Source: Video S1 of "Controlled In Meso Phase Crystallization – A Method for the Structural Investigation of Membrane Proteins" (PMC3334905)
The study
The authors develop a way to set up membrane protein crystallization in a lipid mesophase. Protein solution is placed on dry monoolein lipid without active mixing, then water is drawn off by vapor diffusion to a reservoir. They test it with coloured rhodopsins from Halobacterium salinarum.

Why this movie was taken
To record one whole experiment continuously, with purified bacteriorhodopsin, the model protein. No cells are present. The protein is naturally purple, so colour shows where it is; loss of colour would mean loss of chromophore. At 0 h, 450 nl protein (16 mg/ml) is put on 150 µg monoolein; at 3 h, 450 nl of 1:4 diluted reservoir solution is added, and the drop is equilibrated against undiluted reservoir (2.8 M Na/K phosphate, pH 5.8). Single view of one well, light microscope, constant cold illumination, about 14 h. A title card comes first; a clock (hrs, min, sec) is printed. The operator refocuses at 6:30 h and zooms in at 10:30 h. No scale bar is known.

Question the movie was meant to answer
How do the protein distribution and the look of the lipid phase change over time, and do crystals form, when and where?

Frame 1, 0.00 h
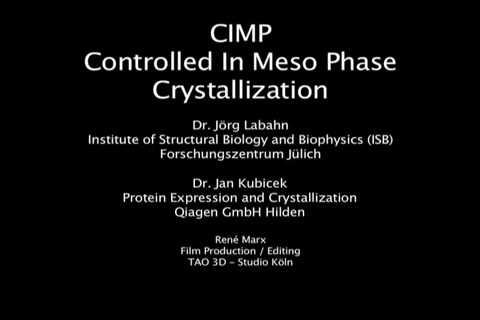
Bacteriorhodopsin is a light-driven proton pump from the archaeon *Halobacterium salinarum*: seven transmembrane helices enclose a retinal bound through a Schiff base to a lysine. In the living cell it packs as trimers into two-dimensional crystalline patches of purple membrane. Here it is purified, with no cells, presumably kept soluble by detergent around its hydrophobic belt. Its retinal absorbs visible light strongly only while correctly held in the folded protein, so the native colour reports both where the protein is and whether it is intact.

The other partner is monoolein, which is known from other work to swell with water through lamellar into bicontinuous cubic phases, depending on hydration. Protein that enters such a continuous bilayer can diffuse within it and, when salt and water loss favour contacts, stack into three-dimensional crystals. The experiment asks whether dry lipid can take up water and protein without mixing, and whether phosphate addition and vapor diffusion then drive nucleation.

The state of the drop is still unknown, because this frame is only the title card, naming the controlled in meso method. It shows no lipid, protein or crystals, so the starting distribution must be read from the first image of the well.

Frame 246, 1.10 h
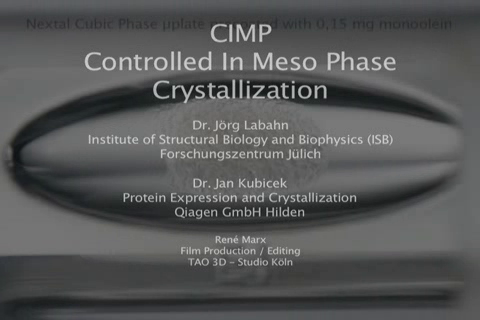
The monoolein is still waiting for its protein. As the title fades into the first view of the well, the lipid sits as a rounded, rough-textured patch on the well floor, and the caption identifies a plate prepared with 0.15 mg monoolein. No bacteriorhodopsin colour is evident in or around it, so this is most likely the dry lipid before the protein drop is added. The nominal 1.10 h is therefore probably not time since mixing; no experiment clock is visible yet.

The grainy texture suggests a solid, scattering deposit with many small surfaces, probably lipid crystallites, although the overlaid title hides fine detail. In other work, dry monoolein has little or no aqueous space between its layers; only on taking up water does it form the continuous bilayer that could host a membrane protein. This patch is the baseline: later clearing or swelling would report hydration, and spreading native colour would report protein entry.

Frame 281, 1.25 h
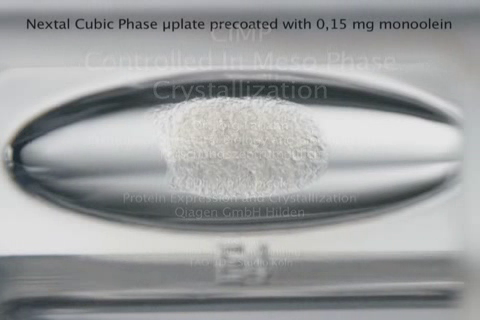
The monoolein has not changed: its outline and surface grain stay the same, and its apparent brightening is only the title fading out over the whole scene. The clearer view supports the earlier reading of a dry deposit that has not yet met protein, since the lipid is pale throughout, no bacteriorhodopsin colour shows in or beside it, and no liquid drop is evident around it.

The lipid is coarse and opaque right to its edge, which fits a solid full of small lipid–air boundaries that scatter light. This roughness probably matters for a method without stirring, because a pitted surface would give water and detergent-solubilized protein more area through which to enter. In other work, the hydrated cubic phase is clear and optically isotropic, so loss of this grain after the protein drop arrives would be the first sign that water is reorganizing the lipid.

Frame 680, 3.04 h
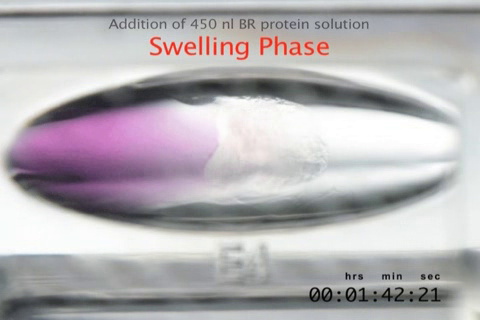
The monoolein is now taking up water, while most of the bacteriorhodopsin remains outside it. The clock reads 1 h 42 min, within the planned 3 h swelling period. After dispensing, the protein solution collected beside the lipid, leaving only a small coloured streak on the patch. That streak gave way within about two minutes, just after 1 h, to a faint pink blush, probably as protein thinned out over or into the lipid, though local chromophore loss cannot be excluded. The view hardly changes before that, as if a still were held under the running clock, so early timing is approximate.

The lipid had already lost about half its grain at the first view after contact (39 min), as expected when water fills its scattering voids. The far rim stays rougher, so wetting looks uneven. The coloured front then moved into the near side of the patch, quickly until about 1 h 20 min and more slowly since. Its sharp edge suggests that water outruns the larger protein–detergent complexes, or that the lipid edge is being reshaped. The liquid is slightly paler although the plate beside it is equally bright, which fits spreading more than exposure and does not by itself show uptake. No crystals are visible.

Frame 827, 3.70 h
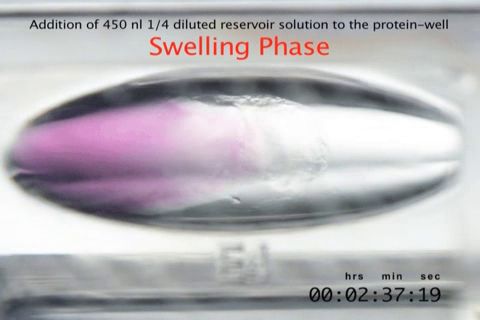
The bacteriorhodopsin first concentrated at the lipid edge, and then a sudden disturbance redistributed it. Until 2 h 35 min the front moved only about a seventh of the patch's width farther into the monoolein, a little faster toward the end, while it sharpened into a thin, strongly coloured line and the zone behind it paled. This supports the idea that water enters faster than the protein–detergent complexes, leaving protein held or absorbed at the boundary. In other work, a coloured photosynthetic reaction center also became enriched in a thin rim of unmixed monoolein (PMC3164205). The pale zone could be locally depleted solution, or clear swollen lipid pushing into the drop.

By 2 h 37 min the line had broken into a diffuse blush reaching deeper into the patch, the liquid's edge had changed shape, and the main pool was slightly paler. A change within about two minutes means flow or mechanical disturbance rather than diffusion. Its cause is not shown: the caption has named the phosphate addition since about 2 h 26 min, but no tool is seen, it is earlier than the planned 3 h, and plate handling or a bursting boundary film could do the same. The blush may lie over the lipid rather than within its bilayers. Persisting colour argues against wholesale chromophore loss; no crystals are visible.

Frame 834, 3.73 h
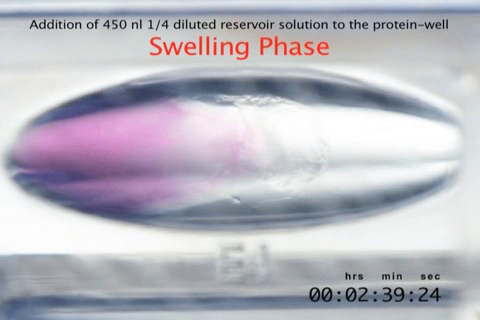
Bacteriorhodopsin has settled after the disturbance and barely moves over these two minutes (clock 2 h 37 to 2 h 39 min). The main pool, the pale zone beside it and the diffuse blush at the monoolein keep their places and outlines. This supports the earlier reading that a brief flow, whatever set it off, redistributed the protein. With the flow over, further spread probably depends on diffusion, which is slow for large protein–detergent complexes and slower still within a lipid phase.

The bluer cast is not a change in the protein, because the plate walls outside the drop shift too, so it comes from lighting or camera colour balance. That matters because bacteriorhodopsin is known to turn blue in strong acid or when stripped of cations, neither of which is expected in phosphate at pH 5.8. The retinal still appears to be held in folded protein. The lipid shows no new clearing, and no crystals are visible.

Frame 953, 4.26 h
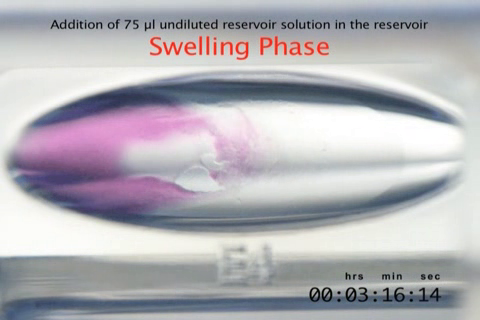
Bacteriorhodopsin stayed almost still until about 3 h 2 min, then was abruptly displaced after a tool reached over the well between 3 h 4 and 3 h 7 min. This is most likely the diluted phosphate addition: it comes at the planned time, and within two minutes liquid covers the far, formerly uncovered side of the lipid. What caused the earlier redistribution therefore remains open.

By 3 h 9 min sharp-edged, pale lobes lay beside the lipid within the protein pool, and by 3 h 13 min a colourless tongue extended from them and split the pool. Protein flanking it became more strongly coloured, which favours displacement or local concentration over chromophore loss. The tongue's blurred inner end fits colourless liquid pushing in. The lobes' crisp edges suggest a separate phase or an unwetted pocket, perhaps trapped air or swollen monoolein.

The lipid's remaining rough rim vanished in the same two minutes, which is too abrupt for hydration alone and fits coverage by liquid, while protein still marks its near side. Reservoir filling has just been captioned, so vapor diffusion has probably removed little water yet. No crystals are visible.

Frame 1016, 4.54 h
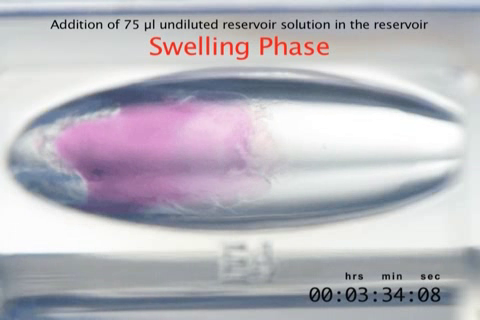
The bacteriorhodopsin pool is pulling together and shifting toward the monoolein. Between about 3 h 21 and 3 h 29 min the colourless tongue shrank to a sharp-edged gap and then closed, while protein withdrew from the far end of the well. The retreat has continued at much the same pace to 3 h 34 min. This paired movement suggests capillary flow or contraction of a viscous phase more than diffusion. The closure also weakens my suggestion that the gap was swollen lipid; an air pocket or unwetted area now seems likelier.

The retreating pool leaves a ragged, pale fringe, and fine wisps have appeared along its sides. These probably mark a stiffening film or mesophase rich in lipid and detergent, formed as phosphate and water loss change the drop, though precipitate is possible. Colour remains strong, so the protein is probably still folded. It now meets the lipid along a broad, irregular boundary, but little colour reaches farther in. A small dark spot within the pool is too indistinct to call a crystal.

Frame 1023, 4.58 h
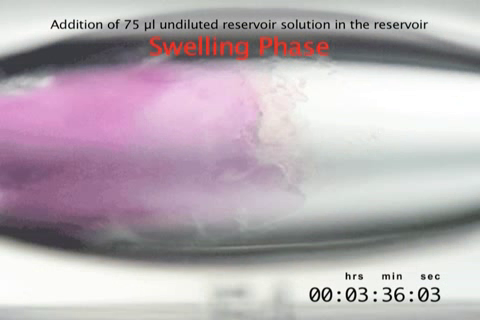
Bacteriorhodopsin shows no clear movement where it meets the lipid in these two minutes (clock 3 h 34 to 3 h 36 min). The view was magnified about 1.6-fold and refocused, so the pool's apparent growth is not spreading. Its retreating far end now lies mostly outside the view, so whether the contraction goes on cannot be judged here. It keeps its strongly coloured part away from the lipid and its paler part nearer to it.

The closer view shows how protein and monoolein meet. The coloured pool ends at a scalloped, folded edge, followed by a narrow, faintly tinted band with lobed margins, then lipid with almost no colour. Simple diffusion between miscible liquids should give a smooth gradient, so this edge suggests distinct phases in contact. The band is probably hydrated lipid holding little protein, though a thin film of liquid or precipitate over the lipid could look similar.

The dark spot in the pool is now only a diffuse shadow, which gives no support for a crystal, and no faceted bodies are visible elsewhere.

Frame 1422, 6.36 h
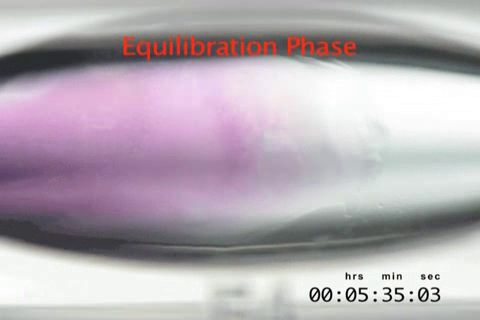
Bacteriorhodopsin is settling beside the hydrated monoolein, and a protein-rich band is forming where they meet. The contraction first went on: the pool's pale far corner widened between about 3 h 36 and 3 h 52 min, then filled back in within about half an hour. The scalloped protein–lipid edge had blurred by 3 h 43 min, but inclusions farther into the lipid sharpened at the same moment, so this is mostly a change of focus and not evidence that the phases merged. Since then the boundary has looked like a graded margin, with a faint greyish-lilac haze reaching toward the lipid, which may mean some exchange of water, detergent and protein.

The pool also became somewhat paler and more even, while from about 4 h 54 min a slightly more strongly coloured band emerged just on its side of the old boundary. Protein may be partitioning into newly formed mesophase there, or the layer may be thicker. Persistent colour favours redistribution over widespread retinal loss.

The caption now marks equilibration, when vapor diffusion should be concentrating phosphate. Faint pale specks come and go in the pool, but none is faceted or coloured enough to call a crystal.

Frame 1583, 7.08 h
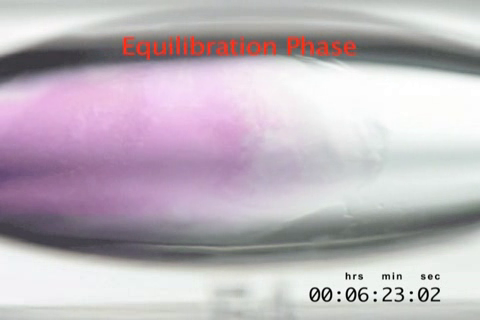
Bacteriorhodopsin is slowly gathering against the monoolein rather than advancing through it. Between 5 h 35 and 6 h 23 min, the narrow, strongly coloured band at the old boundary broadened back into the pool and blended with it, while its lipid-facing margin stayed nearly in place. The haze beyond the margin reached no farther, and the small pink tint there thinned slightly. Protein is therefore probably being concentrated on the pool side, by water loss or by partitioning into mesophase forming there. The two zones touch through a graded margin, but little protein crosses it.

The lipid's wrinkled far margin and small inclusions kept their positions, which suggests a stiff, gel-like phase with little flow. The pool looks faintly mottled, perhaps from mesophase domains or early precipitate, but soft focus limits this reading. No faceted or intensely coloured bodies are visible, so any nucleation is still below what this view can show.

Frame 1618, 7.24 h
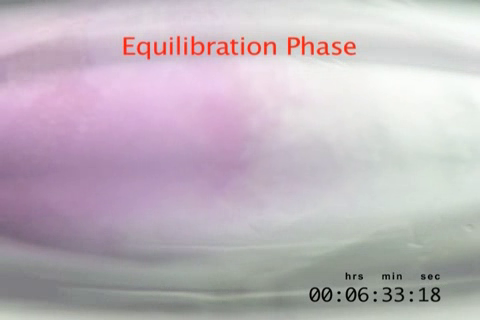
Bacteriorhodopsin and monoolein have not clearly changed over these ten minutes (clock 6 h 23 to 6 h 33 min). The protein's more strongly coloured zone still meets the lipid along the same graded margin, with only a trace of pink and the greyish haze beyond it. The pool's paling and apparent spread are not evidence of retinal loss or diffusion, because the well walls lose contrast too, and the view appears to be blending into a refocused, enlarged one.

This stability fits a viscous or gel-like contact zone in which protein moves slowly, while vapor diffusion probably continues to draw off water and raise phosphate concentration. In other in meso work, nucleation needs these conditions to push the protein past supersaturation, and the drop gives no visible sign of having reached that point. The pool's mottling cannot be followed through the blended view, so early domains or precipitate remain possible, but no crystals are visible.

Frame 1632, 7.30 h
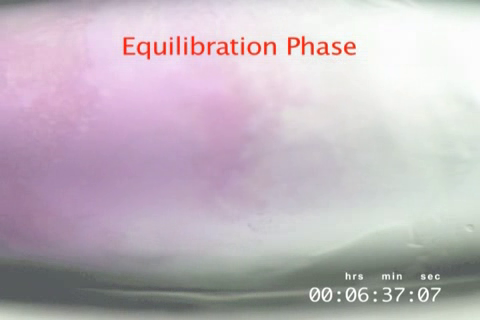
Bacteriorhodopsin has probably not moved in these four minutes (clock 6 h 33 to 6 h 37 min). The blend into the enlarged, refocused view is finishing, so the pool's wider reach and the lipid's sharper contours are revealed rather than newly formed.

The better focus shows that the protein is unevenly distributed. At the pool's far end from the monoolein, the coloured material is granular and pinker. The contact band is also pinker, with an irregular margin and faint tinted patches just beyond it, while the pool between them is smoother. This supports my earlier suspicion of mesophase domains or fine precipitate, and makes focus alone a less likely cause of the mottling. The hue difference could reflect thickness, lighting or the protein's local lipid–detergent environment, and is not evidence of retinal loss.

The grains have no facets or distinct edges, so they cannot be called crystals. If they are nuclei, they should grow and darken in place as water leaves.

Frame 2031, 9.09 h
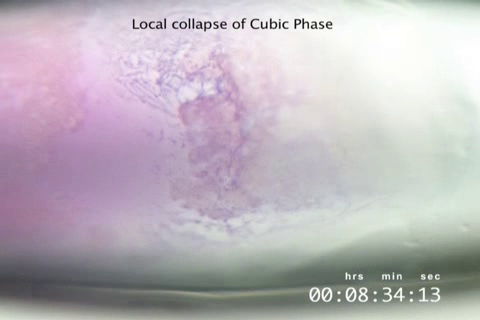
The mesophase where bacteriorhodopsin meets monoolein is breaking up, so the stability I described earlier was temporary. It begins at the thin side margin of the contact band, where small dark flecks and pale gaps are distinct by 6 h 58 min. By 7 h 16 min one patch of the band had gained a sharper edge, and between 7 h 30 and 7 h 36 min fine branching lines appeared along the main boundary, then thickened into a network. Near 8 h 15 min rays and separate flecks spread into the protein pool within about two minutes, followed by slower spread to 8 h 34 min. Little happened in the lipid.

The caption calls this local collapse of the cubic phase. Vapor diffusion and concentrating phosphate are probably pulling water from the bilayer channels, splitting a smooth phase into domains, and the start at the thin margin would fit the layer that dries first. In other work, dehydration or cooling can turn monoolein lamellar (PMC9070699), but this view cannot identify the new phase; film wrinkling or precipitation could look similar.

Colour persists around the gaps, suggesting that protein is redistributing rather than losing retinal broadly. The dark lines may be refractive edges or protein-rich seams. Neither they nor the far-end grains show crystal facets.

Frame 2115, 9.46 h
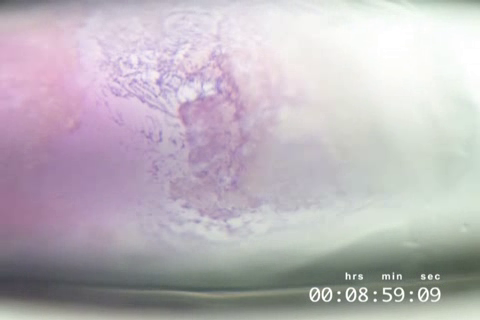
The collapse of the mesophase is still advancing into the bacteriorhodopsin pool, steadily over these 25 minutes (clock 8 h 34 to 8 h 59 min). The branching network extends farther from the monoolein, while the older coloured blocks at the contact band keep their shapes and the lipid side barely changes. The new domains therefore seem to hold their positions once formed, as expected of a stiff phase.

Ahead of the main network, faint separate flecks have darkened and multiplied, and the pool around them has paled. This suggests that the transition also starts at scattered sites, and that protein is being concentrated into strands or flecks as its surroundings are depleted. Continued water loss probably drives this, although refraction at new phase edges could exaggerate both the dark lines and the pale gaps.

The flecks are curved and irregular, without crystal facets. The far-end grains have not clearly grown or darkened, which gives no support for their being nuclei.

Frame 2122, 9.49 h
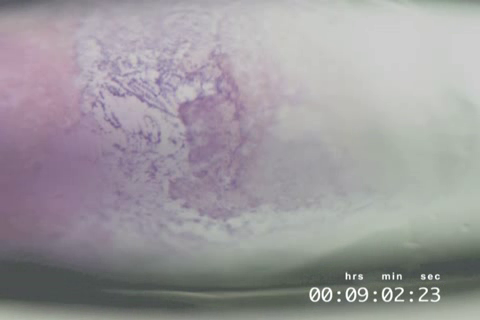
The mesophase collapse has accelerated: in just over three minutes (clock 8 h 59 to 9 h 02 min) it crossed much of the smooth bacteriorhodopsin zone and reached the edge of the pinker, granular material, so my "steady" advance no longer holds. Small flecks appeared ahead of the network, then darkened and joined it as the pool around them cleared. The blocks at the contact band kept their shapes, and the lipid side changed little.

This is faster than I would expect if protein diffused along with the front. More likely, gradual water loss and rising phosphate have brought the remaining phase near a threshold where it converts locally, sweeping protein only short distances into strands. Rapid precipitation or film rupture could look similar.

The overall dulling includes the lipid and well, so it reflects illumination or exposure rather than retinal loss. The granular region has not yet broken up, and the strands and flecks still lack crystal facets.

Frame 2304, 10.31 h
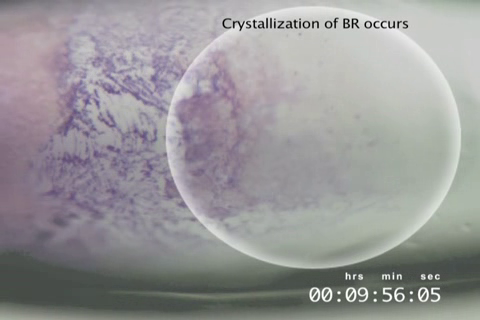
Bacteriorhodopsin is now probably nucleating on the monoolein side of the contact band, where little protein colour ever showed. A few tiny dark specks, absent at 9 h 02 min, become visible there from about 9 h 38 min and are more numerous by 9 h 56 min. The caption reports crystallization and highlights this region. The specks are too small to show facets or colour, so the movie alone cannot exclude precipitate or salt. If they are crystals, enough protein must have entered the lipid bilayers to feed them, so my earlier view that little crossed the margin probably underestimated a dilute, pale population. My suggestion of nuclei among the far-end grains gains no support.

On the pool side, collapse filled the remaining smooth zone by about 9 h 20 min, then crept more slowly into the granular material, as its strands thickened and darkened. This probably reflects protein concentrating into a separate, disordered phase. The lipid side stays smooth, perhaps as intact mesophase through which protein can still diffuse to growing crystals.

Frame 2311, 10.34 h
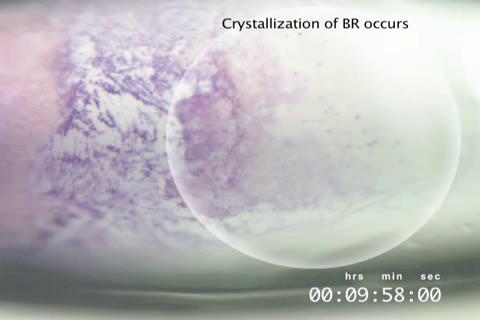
The bacteriorhodopsin drop has not clearly changed in these two minutes (clock 9 h 56 to 9 h 58 min). The whole view brightened in one step, well walls included, so the paler lipid is not evidence of protein depletion or retinal loss. The same step brings out a row of fainter specks that the dimmer view hid, so neither their better contrast nor their larger number is evidence of growth or fresh nucleation; nucleation had simply gone further than the dim frames showed.

What the stillness does show is that the specks on the monoolein side keep their positions relative to the contact band and to each other. This fits bodies held in a stiff mesophase, or resting on a surface, rather than drifting in liquid. If they are crystals, they are probably growing slowly, fed by protein diffusing through the surrounding bilayers, so two minutes is too short to see it. They remain too small to show facets or a definite protein colour, and precipitate or salt is still possible. The collapsed strands and their border with the granular material also hold still, so the fast phase of collapse is over.

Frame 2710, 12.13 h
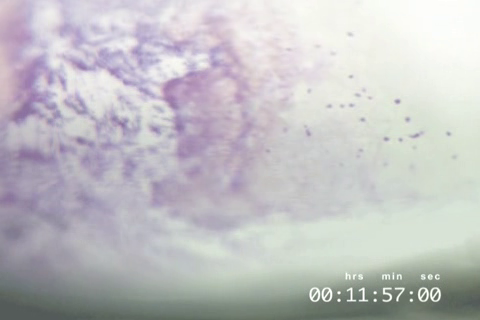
Bacteriorhodopsin has probably gone through a burst of nucleation on the monoolein side, followed by growth that then stalled. The visible specks rose from about 17 to 40 between 9 h 58 and 10 h 16 min. After that nearly the same set keeps its arrangement while it goes on darkening: corrected for the zoom, the colour held in the largest bodies rose by nearly half to about 11 h, then stayed level to 11 h 57 min. The view was enlarged about 1.3-fold over this time, so the later size increase is mostly magnification. Such a pattern is expected if early nuclei draw protein from the surrounding bilayers and lower supersaturation, although no depleted halos are visible.

The darkest bodies now show the protein's native colour, which weakens my salt alternative, since phosphate crystals would be colourless, and suggests that the retinal is still held in folded protein. They are compact and discrete, unlike the collapsed strands, but facets are unresolved, so compact protein aggregates remain possible. The darkest lie well beyond the contact band, in nearly colourless lipid, so protein must have travelled farther than its faint haze implied.

The collapsed strands keep their layout; their softening from about 11 h 12 min probably reflects focus rather than dissolution.

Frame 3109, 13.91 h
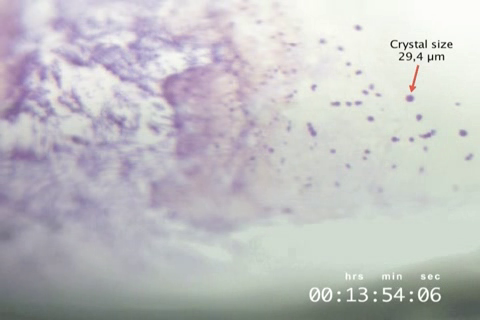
Bacteriorhodopsin has condensed into many compact, strongly coloured bodies, and the caption calls one a 29.4 µm crystal. Little changed until about 12 h 28 min. Then, in only 17 minutes, to 12 h 46 min, isolated bodies gained about three quarters more colour and broadened slightly, and many more could be seen, including small ones near the contact band. Magnification was constant, and refocusing would darken bodies by narrowing them, so this is probably real growth. If the newly visible bodies are new crystals, my single early burst was too simple. The size caption appeared near 12 h 20 min, before this growth, so it is unclear which stage it measures.

The protein probably arrived by diffusion through the lipid bilayers; why uptake resumed after a long pause is not shown, perhaps a further step in dehydration or salt. Small, crowded bodies in the protein-rich band and fewer, larger ones in paler lipid fit more nuclei sharing protein where supersaturation is higher. Slower growth to 13 h 54 min, about a sixth more, suggests that local protein supply or supersaturation has fallen.

In other in meso work, bacteriorhodopsin crystals are stacked membrane-like layers; here facets remain unresolved. Native colour argues that the retinal-bound fold survived, while the collapsed strands remain disordered.

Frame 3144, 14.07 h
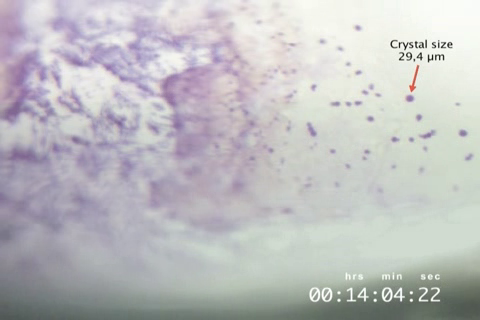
The bacteriorhodopsin bodies have not visibly changed over these ten minutes (clock 13 h 54 to 14 h 04 min). The captioned 29.4 µm crystal and its neighbours keep their size, colour and arrangement, no new bodies appear, and the small ones in the contact band neither grow nor dissolve. This fits crystals held in a stiff mesophase and close to balance with the protein left around them. My inference of falling supersaturation remains tentative, though, because slow growth could go unseen over so short a time.

The collapsed strands also hold their layout, so neither phase is visibly feeding on the other. The drop ends with two fates for the protein: disordered strands where the protein-rich mesophase collapsed, and compact bodies where dilute protein had probably entered smoother, lipid-rich mesophase. Lasting native colour suggests that the retinal is still held in folded protein, but colour cannot show lattice order; that would need diffraction.

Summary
Bacteriorhodopsin, its retinal colouring only the folded protein, moves from detergent solution toward hydrated monoolein, whose bilayers can host it. Phosphate and water loss then favour protein–protein contacts. The lipid had lost about half its grain at the first wetted view (39 min, clock), presumably through hydration, while most protein stayed outside and built a thin coloured line at the lipid edge. The protein was redistributed between 2 h 35 and 2 h 37 min by an unseen cause, displaced again after a tool entered at 3 h 4 min, then contracted toward the lipid. By 6 h 23 min it had gathered along a graded margin, with only faint haze beyond.

The protein-rich phase then broke into a branching network, captioned as cubic phase collapse: first flecks at a thin side margin by 6 h 58 min, lines along the main boundary from about 7 h 30 min, and sudden advances into the pool near 8 h 15 and 9 h. Specks appeared on the lipid side from about 9 h 38 min, multiplied to 10 h 16 min, darkened to 11 h, paused, and grew again between 12 h 28 and 12 h 46 min into compact bodies with native colour, nearly static by 14 h 04 min. Dehydration probably drove both outcomes: disordered strands in the pool, crystals in the lipid.

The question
The movie answers partly. Protein distribution and lipid appearance are clear: protein stays mainly beside the smoothing lipid (2 h 39 min), concentrates at the margin (6 h 23 min), then is rearranged by collapse of the protein-rich phase (9 h 02 min), while the lipid side stays smooth. Discrete bodies appear in and beyond the contact band from about 9 h 38 min, are evident by 9 h 56 min, and are largest in paler lipid at 14 h 04 min, where one is captioned 29.4 µm. Native colour argues against salt, but crystallinity rests on the captions, since facets are unresolved. Nucleation could have begun earlier, below resolution, and dim frames before 9 h 58 min hid some specks. Growth in two stages survives correction for zoom and focus, but absolute rates are uncertain: bodies span few picture elements, and the clock is an overlay that runs over near-still images in the first hour and once steps back by about a minute near 3 h.

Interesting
1. The largest bodies lie where little protein colour showed, with smaller, crowded ones nearer the pool. Dilute protein in intact bilayers may nucleate rarely and grow longer. The pattern is clear, the cause only moderately likely. Vary protein load, track diffusion with labelled protein, and confirm order by X-ray diffraction.

2. Change comes in steps. Collapse spread slowly but jumped near 8 h 15 and 9 h, each within about two to three minutes and with flecks ahead, and the bodies grew again at 12 h 28 min after a pause of about an hour and a half. This suggests hydration or salt thresholds rather than protein diffusion alone: moderately sure, though film rupture could explain the collapse. Time-resolved small-angle X-ray scattering across the front and around the bodies, at several drying rates, would identify the phases.

3. Within single frames, the far-end granular protein absorbs relatively less red light than the strands, and the bodies resemble the strands. In other work, bacteriorhodopsin dispersed in monoolein cubic phase showed no sign of aggregation beyond its monomeric form in detergent (PMC7792994), and detergent-solubilized monomers absorb at shorter wavelengths than trimers in purple membrane, so the hue may report reassembly. I am unsure, because thickness and scattering also alter hue. Microspectrophotometry, with circular dichroism for trimer coupling, could test it.

